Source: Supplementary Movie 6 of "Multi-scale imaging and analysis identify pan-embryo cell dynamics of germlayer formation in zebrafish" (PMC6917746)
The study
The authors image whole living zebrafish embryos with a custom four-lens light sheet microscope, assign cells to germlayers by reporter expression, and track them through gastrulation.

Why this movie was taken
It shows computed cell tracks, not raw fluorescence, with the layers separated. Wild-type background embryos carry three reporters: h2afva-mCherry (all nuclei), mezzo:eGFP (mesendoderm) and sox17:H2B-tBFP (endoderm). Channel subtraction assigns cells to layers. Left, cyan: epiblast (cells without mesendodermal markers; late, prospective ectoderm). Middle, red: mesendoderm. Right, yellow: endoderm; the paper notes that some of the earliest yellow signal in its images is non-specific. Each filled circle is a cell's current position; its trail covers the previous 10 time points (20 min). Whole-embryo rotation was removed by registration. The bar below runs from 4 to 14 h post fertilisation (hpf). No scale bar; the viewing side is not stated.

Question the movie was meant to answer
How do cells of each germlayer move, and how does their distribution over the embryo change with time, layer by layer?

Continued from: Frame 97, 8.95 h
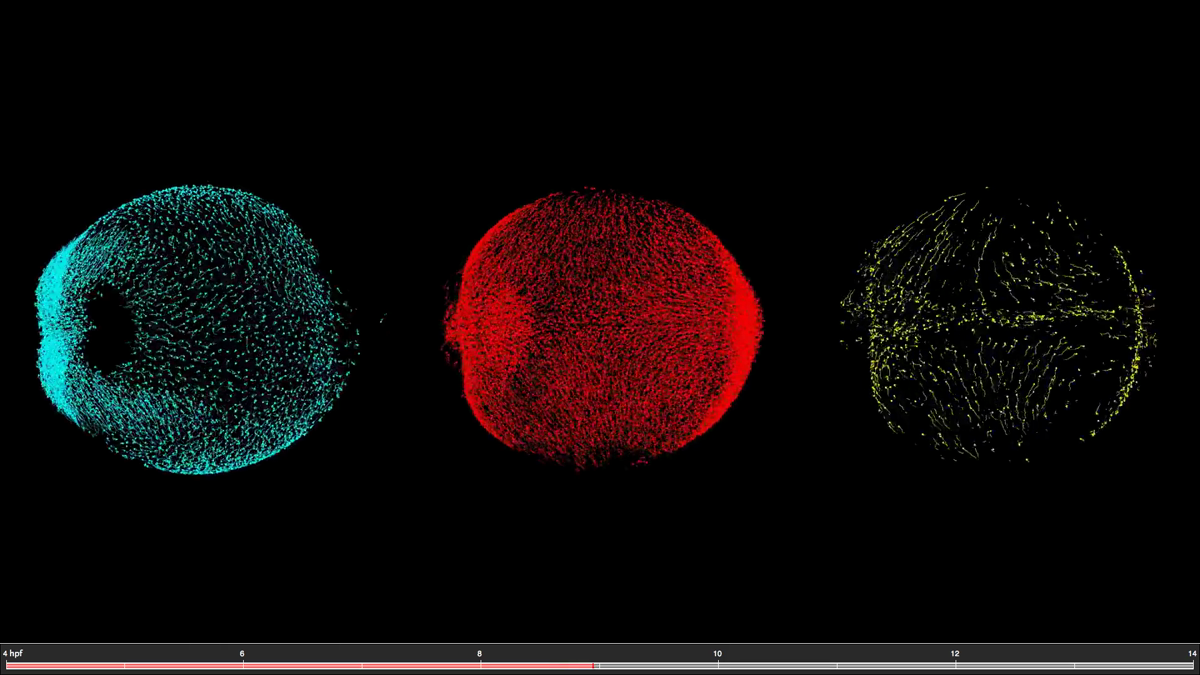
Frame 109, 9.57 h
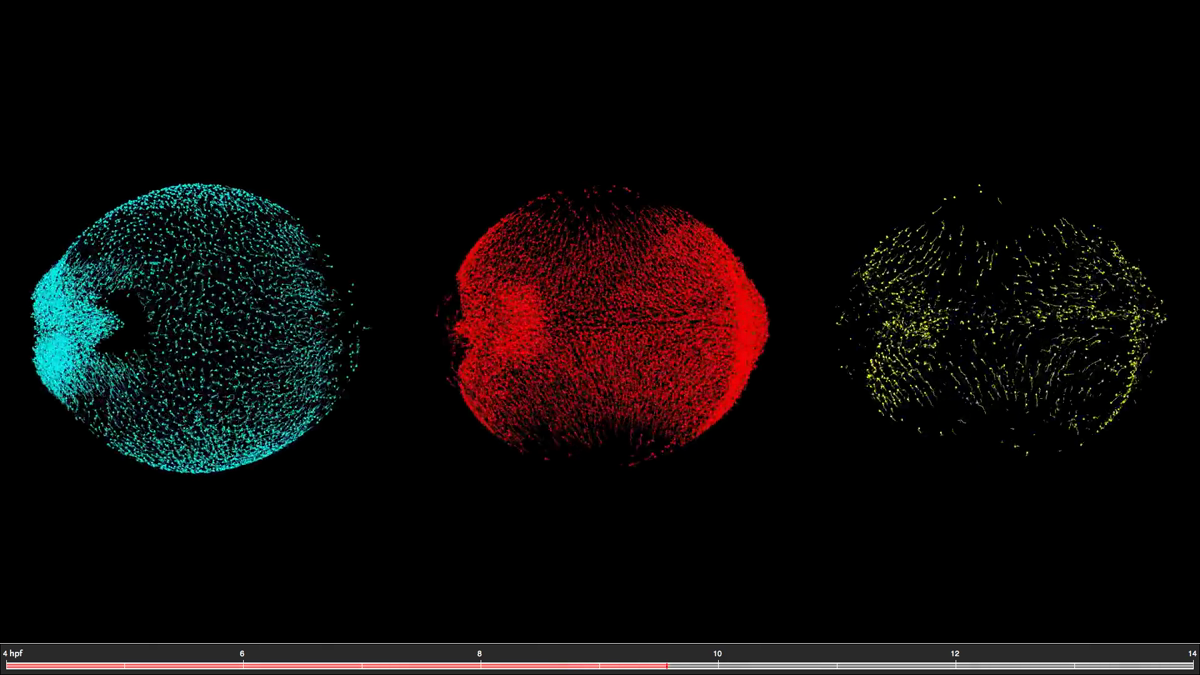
Convergence is now emptying both flanks of the embryo. Mesendoderm cells had begun thinning at one lateral edge by 8.95 h; that clearing deepens, and a matching one opens on the other side by about 9.5 h, with trails still pointing across the axis. Fine parallel boundaries appear along the midline toward the posterior end, probably notochord separating from paraxial mesoderm. Endoderm cells also leave the flanks and collect near both ends of the axis, while the central file becomes broken midway. Axial extension could thin it, though some cells may lose detectable reporter.

Epiblast cells at the presumed anterior end now pack across the midline, and from about 9.1 h a dense wedge pushes into the gap, reducing it to a crescent. These are probably anterior neural plate cells converging over the prechordal plate. The mezzo-dense patch shifts the same way, so residual rotation may contribute, but the wedge advances farther than the gap's opposite border. Reclassification of nuclei as the patch beneath moves away remains possible.

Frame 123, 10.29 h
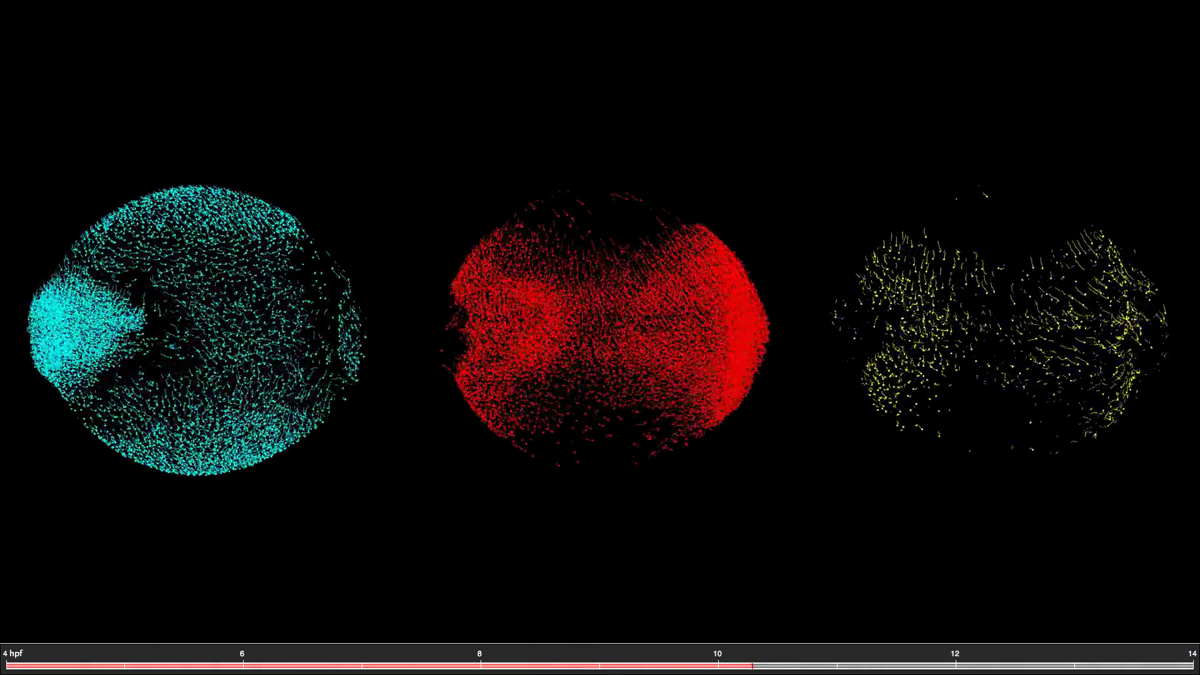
Convergence is giving the mesendoderm a compact body axis at about the expected bud stage. Both flanks keep emptying, leaving an hourglass: a dense posterior cap, probably the forming tailbud, and a broad anterior field joined by a narrower trunk. The midline boundaries fade after about 10.0 h, probably because cells crowd or layers overlap; this is not evidence that notochord separation reverses. Endoderm cells likewise group toward both ends as the central file thins midway, whether through extension or reporter loss.

The two anterior epiblast lobes merge by about 9.8 h into one midline wedge, which keeps advancing until the gap is only a sliver. Sparser zones open beside it, supporting convergence of anterior neural plate rather than reclassification alone. The mezzo-dense patch, becoming crescent-shaped, shifts the same way, but the wedge now overlaps much of it, as expected if neural plate covers prechordal plate.

Long, similarly oriented trails appear in several layers by 10.19 h, so residual rotation may exaggerate late movement.

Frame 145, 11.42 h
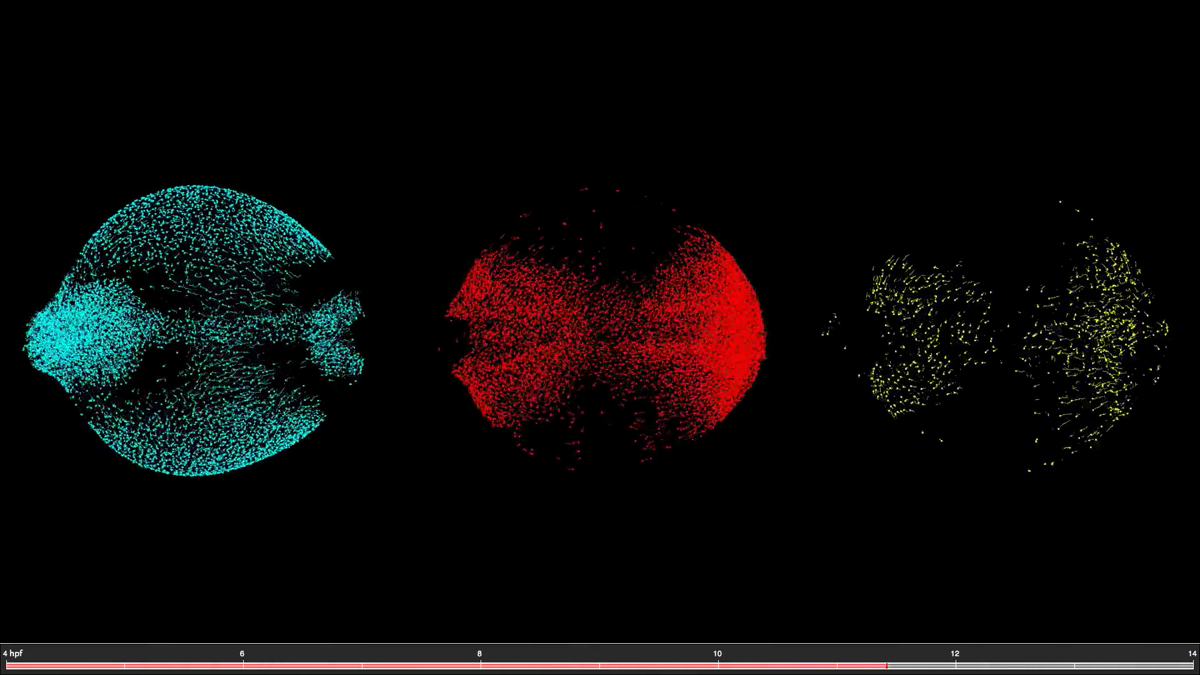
Convergence now appears to be gathering the epiblast into a neural axis, as early segmentation would be expected. Sparse trunk epiblast beyond the anterior wedge condenses from about 11.0 h into a narrow midline strip, probably neural plate starting to form a keel. Clear lanes open beside it, separating it from broad flank epiblast that is probably epidermal. At the tailbud, epiblast resolves into two lobes that meet the strip, although mezzo-dense cells there could mask neighbouring epiblast. The anterior mass rounds and protrudes, consistent with the forming head.

Mesendoderm keeps leaving the flanks, narrowing the trunk. From about 10.65 h paired denser bands flank a sparser midline near the tailbud, probably paraxial mesoderm beside notochord. The anterior mezzo-dense crescent evens out by about 11.0 h, through prechordal dispersal or reporter decline. Individual somites are not resolved.

Endoderm becomes two separate groups, an anterior, probably pharyngeal, field and a posterior band. Mesendoderm and endoderm trails shorten overall, suggesting slower migration or less residual rotation.

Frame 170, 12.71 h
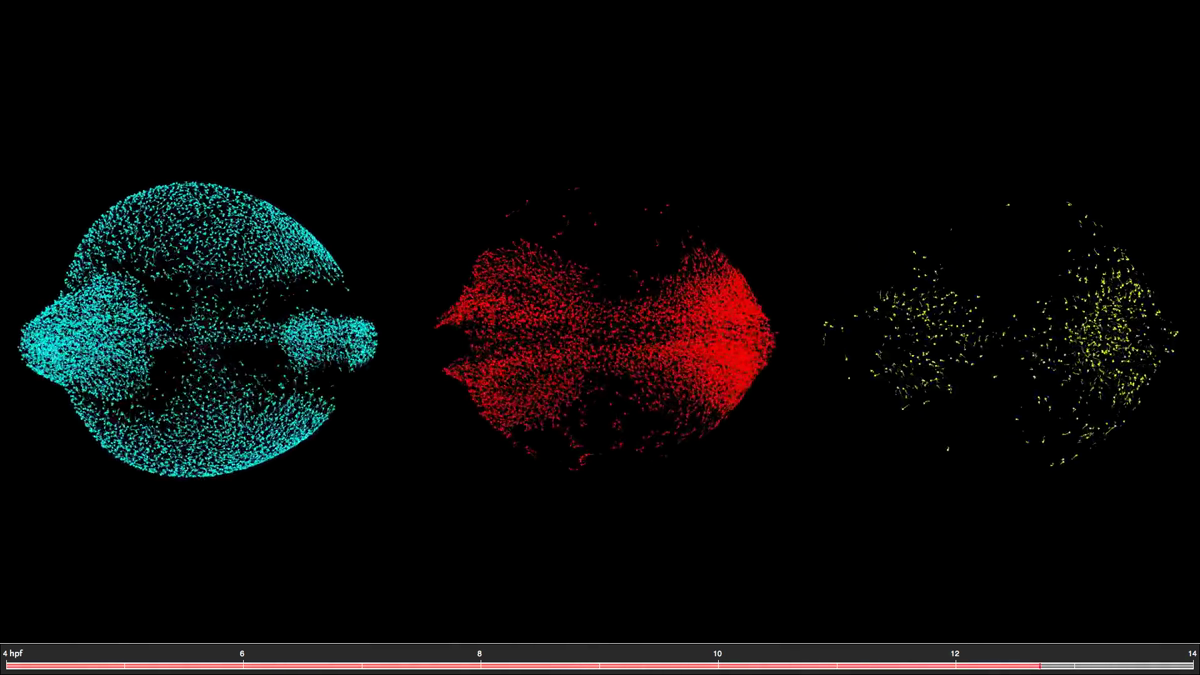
Convergence now closes the posterior epiblast into a single midline structure, probably posterior neural plate narrowing into a keel. The two tailbud lobes approach each other from 11.42 h, meet by about 12.3 h, then form a compact block about a quarter narrower than the pair of lobes had been, while its posterior end advances slightly. Narrowing with lengthening suggests convergence and extension more than unmasking of epiblast by fading mezzo signal, though unmasking may contribute. The head epiblast becomes broader, less dense and blunter at its trunk-facing border, perhaps as the brain rudiment reshapes.

The mesendoderm trunk narrows by nearly a fifth, and paired dense bands run beside a sparser midline into the tailbud, strengthening the paraxial mesoderm and notochord reading. The anterior mesendoderm sharpens into two horns beside a midline cleft, probably head mesoderm flanking the thickening brain.

Posterior endoderm gathers near the midline; the anterior field contracts and thins, through convergence plus possible reporter loss. Trunk epiblast trails shorten by about 12.3 h, suggesting slower movement there.

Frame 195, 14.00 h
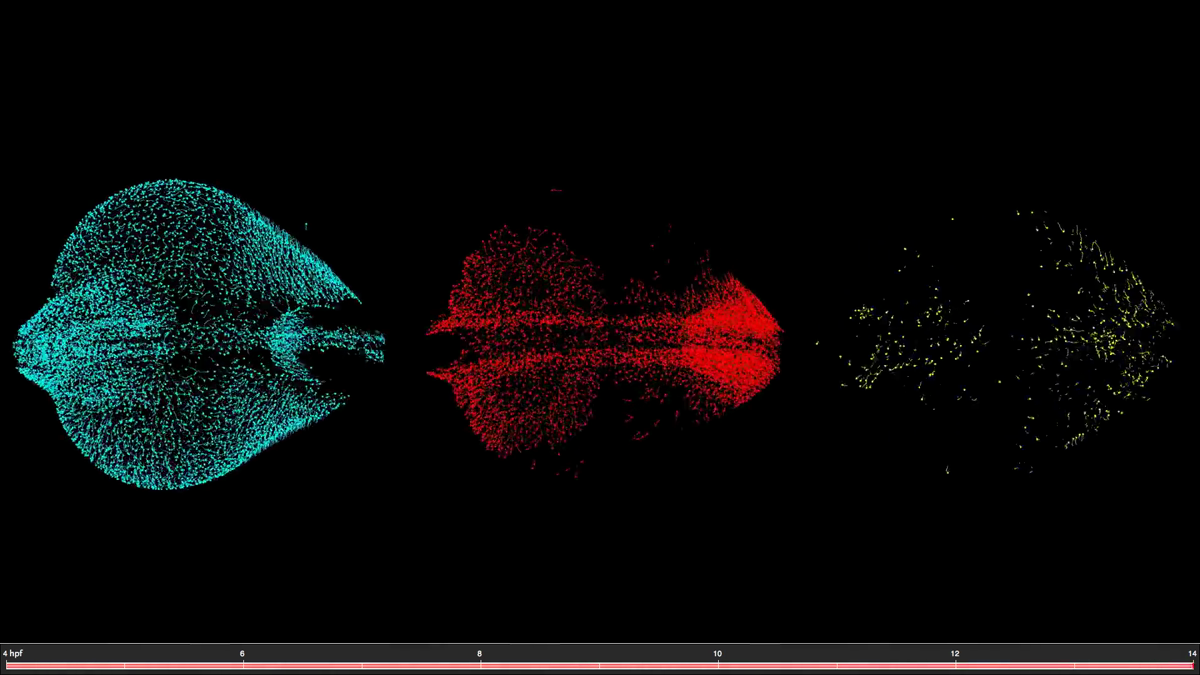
Flank ectoderm now moves as mesendoderm convergence through the mid-trunk levels off. Epiblast on both flanks gains long, roughly mirrored trails, most clearly from about 13.4 h. The flanks taper posteriorly while the clear lanes beside the trunk strip partly fill, as expected if epidermal ectoderm follows the neural keel dorsally. The head-trunk epiblast border blurs and longitudinal stripes emerge by 13.8-14.0 h, probably brain and hindbrain tissue thickening along the axis, though folding itself cannot be seen in this projection.

The posterior epiblast block becomes a winged cluster with a thin tail. The cluster lies near the front of the mezzo-dense tailbud, so class assignment may shape it; a keel reading of that block is therefore less secure.

Mid-trunk mesendoderm is no narrower than at 12.7 h, but it sharpens into two continuous bands along a clear midline, strengthening the paraxial identity. The tailbud narrows, whereas anterior mesendoderm spreads laterally and thins, so convergence is regional. Anterior endoderm thins to sparse cells with small paired groups, possibly pharyngeal; posterior endoderm trails lengthen obliquely, suggesting renewed convergence or transport with surrounding tissue. Individual somites remain unresolved.

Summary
Nodal signalling from the margin, known from other work, separates mesendoderm from epiblast, and gastrulation then moves each layer differently. Mezzo-positive cells first formed one small arc, probably dorsal, and closed into a marginal ring by about 4.7 h through recruitment in place. Epiblast spread radially in epiboly. From about 5.7 h, mesendoderm with some sox17-class cells streamed inward from the densest sector, against epiblast flow, implying internalisation. A compact mezzo-dense patch stayed at that sector and is a better prechordal plate candidate than the stream's faster leaders. By 7.9-9 h, mesendoderm and endoderm were converging on a midline, and both flanks then emptied. The mid-trunk mesendoderm narrowed from about nine tenths of the embryo's diameter at 8.95 h to half at 10.29 h and just over a quarter by 12.71 h, then stayed level as paired bands, probably paraxial mesoderm, sharpened. Anterior epiblast closed over the patch by 10.3 h, and a midline strip, probably neural, condensed from 11 h.

The stream set out from the side where the head later lies and travelled toward the later tailbud side. The authors' companion movies label the first mezzo sector as the dorsal lip and place head and tailbud at opposite ends of the axis, so these labels are probably right and the displayed orientation must change. One geometry that fits is an early cap seen through the nucleus-free yolk, then a turn of about a quarter that brings the dorsal side to face us and the animal pole to the head end. The viewing side is not stated, so this remains an inference.

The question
The movie answers this partly: relative distributions are clear, but absolute paths are less so. Epiblast changes from a radially spreading sheet (6.22 h) to an anterior wedge (10.29 h), then a midline strip with broad flanks (14.00 h). Mesendoderm goes from arc (4.00 h) to ring with inward stream (6.22 h), near-complete cover (8.23 h), hourglass (10.29 h) and paired bands (14.00 h). Endoderm goes from marginal clusters (6.22 h) to a central file with lateral cells converging dorsally (8.23 h), then anterior and posterior groups (10.29 and 14.00 h). Depth and lineage are unseen, and near and far faces cannot be told apart. Residual rotation, reporter timing and reclassification limit speed, heading and cell-number claims.

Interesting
1. A sparse mezzo-positive field appears inside the ring, opposite the densest sector, from about 5 h and becomes radially ordered like epiblast. These may be surface-layer or yolk syncytial nuclei, or marginal cells responding late. In-place onset is fairly secure; identity is not. Depth-resolved tracks with layer markers, with and without Nodal inhibition, would test this.

2. Lateral endoderm changes from varied headings at 7.66 h to mirrored dorsal convergence by 8.23 h, while the central file already runs along the axis. The two groups may follow different guidance or be carried by different mesoderm. The difference is moderately secure. Relative endoderm-mesoderm velocities and transplants of endoderm cells between positions would test it.

3. An epiblast-free gap matches the mezzo-dense patch from 6.7 h, and an epiblast wedge closes it by 10.3 h. Neural plate may converge over prechordal plate, or strong underlying signal may hide epiblast through reclassification. Confidence is moderate to low. Photoconverting overlying nuclei, with a goosecoid reporter below, would separate movement from reassignment.

